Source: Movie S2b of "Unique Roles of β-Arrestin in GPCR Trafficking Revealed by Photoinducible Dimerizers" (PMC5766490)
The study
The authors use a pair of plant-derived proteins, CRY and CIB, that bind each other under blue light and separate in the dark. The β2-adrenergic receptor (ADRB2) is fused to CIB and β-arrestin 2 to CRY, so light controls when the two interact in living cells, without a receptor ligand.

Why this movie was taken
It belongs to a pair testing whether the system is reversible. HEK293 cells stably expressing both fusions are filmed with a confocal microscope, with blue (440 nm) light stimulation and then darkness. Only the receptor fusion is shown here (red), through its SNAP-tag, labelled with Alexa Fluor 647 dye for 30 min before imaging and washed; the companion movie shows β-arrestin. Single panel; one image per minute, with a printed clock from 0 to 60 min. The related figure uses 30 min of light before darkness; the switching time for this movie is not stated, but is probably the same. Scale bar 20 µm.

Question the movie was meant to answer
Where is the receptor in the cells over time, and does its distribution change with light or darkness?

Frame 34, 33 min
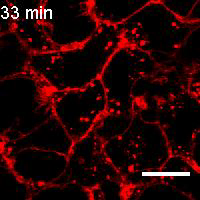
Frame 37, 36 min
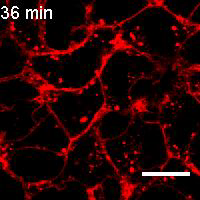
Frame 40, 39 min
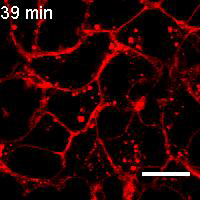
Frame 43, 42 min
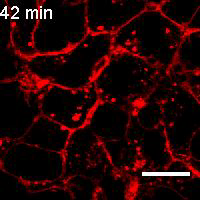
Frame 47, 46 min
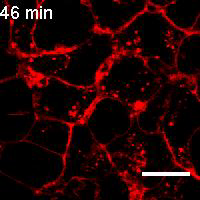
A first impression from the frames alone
The largest receptor bodies may be arrestin-CRY-glued vesicle clusters that fall apart in the dark. Seen: two bright puncta touch at 33-34 min and form one compact body by 36 min. It becomes lumpy at 41-42 min, elongates at 44 min, is a group of small puncta at 46-48 min, and is finer specks by 51-53 min. The notes report that its arrestin, in the companion movie, falls to near cytoplasmic level at 44-46 min, later than on smaller puncta. Established: plant CRY2 can self-associate in blue light as well as bind CIB, and CRY2 assemblies have been used to aggregate vesicles. Inference: if this CRY does the same, multivalent arrestin-CRY could crosslink receptor-bearing vesicles. Avidity would then explain the late arrestin loss, and loss of the glue would explain the break-up, without any recycling. The merger occurs after the apparent light-off but while the body is still arrestin-rich, so it does not exclude this idea.

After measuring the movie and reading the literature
One large receptor body breaks up in darkness
In one tracked cell, a large internal body carrying the adrenaline receptor forms by merging of two spots and then loosens into small specks as arrestin leaves it after blue light is switched off, but the cause, whether an undone light-sensitive glue or normal endosome division, is untested.

Blue light binds arrestin-CRY to receptor-CIB and receptor enters the cell in vesicles. The first reader proposed that one unusually large receptor body is a raft of vesicles glued by arrestin-CRY that falls apart in the dark.

First, what could not be tested: there is no CRY variant with reduced oligomerization, no re-lighting, no electron microscopy and no receptor movie under light beyond 30 min. The one available test of the glue idea, slower arrestin release from large bodies, did not support it.

The sequence itself is real in the one body tracked. Two spots meet at 33-34 min, are one compact body at 35-39, lumpy at 40-42, stretched at 43-44, a group of spots at 45-48 and specks after that. Satellites touch it at 40-44, so not every later speck need come from it. By eye, large bodies in two other inspected cells loosen at 43-48 min, but these were chosen for brightness. Counts do not establish a field-wide change: large and total spots decline together and small spots do not rise, and the large share of spot area is noisy.

The companion movie shows that both precursors and the merged body are rich in arrestin, which drains after about 30 min. By about 41 min small, medium and large spots keep 0.51, 0.52 and 0.50 of their arrestin per receptor; the body keeps 0.41. It stays visible longer because it starts brighter. A mild trend to longer fitted times with size has overlapping intervals.

Under continuous light in S1a, bodies accumulate to 30 min, yet at least one lump parts into three spots within two minutes. Loss of light is therefore not required for a lump to separate. S1a cannot say what happens at 45 min.

Glue remains possible. The paper says its fusions should oligomerize in light; CRY2 clusters on ER membrane through CIB1 and can gather synaptic vesicles reversibly. Receptor recycling after arrestin release, supported in the paper by surface ELISA, would also give stretching and break-up. Saturated pixels prevent telling one lumen from several.

Figure 3a prints this field at 40 and 50 min, before and after the break-up, without comment.

Conclusion: break-up of one body is confirmed, with two similar cases by eye. Its coincidence with arrestin loss is seen; that arrestin loss causes it, through glue or through recycling, is untested. A low-oligomerization CRY and a 60 min light control in the receptor channel would decide.

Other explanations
1. Endosome fission/recycling after arrestin release (about 0.5). For: body elongates before breaking; source ELISA shows surface receptor 75% to 80% in 60 min dark after 60 min light. Against: no clear tubules at one frame per minute; specks remain at 60 min.
2. Chance meeting and parting of endosomes, unrelated to darkness (about 0.2). For: lump splits in light in S1a; no population size shift. Against: two inspected neighbours loosen in the same minutes, but these were selected.
3. Local focus or cell-shape change (about 0.1). For: a neighbouring rounded cell squeezes the tracked cell; local z-shift is not excluded. Against: field sharpness steady and the adjacent membrane stays crisp.
4. Bleaching or thresholds alone (below 0.05): cannot turn one body into several resolved spots.

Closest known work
Nearest: PMC9763335 (opened, passages): CRY2 oligomers cluster synaptic vesicles (EM), function recovers in dark, tau 6.35 min. Same mechanism by design; here endosomes, arrestin-CRY with receptor-CIB, and glue unproven.
PMC5601944 (opened, passages): CRY2 binds CIB1, and after recruitment to ER membrane forms large clusters; no endosomes or GPCR.
PMC5766490 (opened): the source; arrestin release, recycling, CRY/CIB oligomers acknowledged; no vesicle break-up described.
PMC6406598 (abstract only): LARIAT clusters.
IM-LARIAT (Rab vesicle clustering) is recalled only; searches 25 and 36 did not return it.
Left as new: only the described break-up of one (by eye, bodies in three cells) receptor body during arrestin loss.

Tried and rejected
Late arrestin release from large bodies: not supported. Population size shift: not shown; large and total spots fall together, area share noisy, so my earlier field-wide claim is withdrawn. Field-wide focus loss: no sign; duplicate frames: none. Mdm2 movies as receptor controls: unusable; an S3a Mdm2 group at 57-60 min in light may be separating or arriving bodies. Body-fit failure on unsegmented frames, dropped in a check.

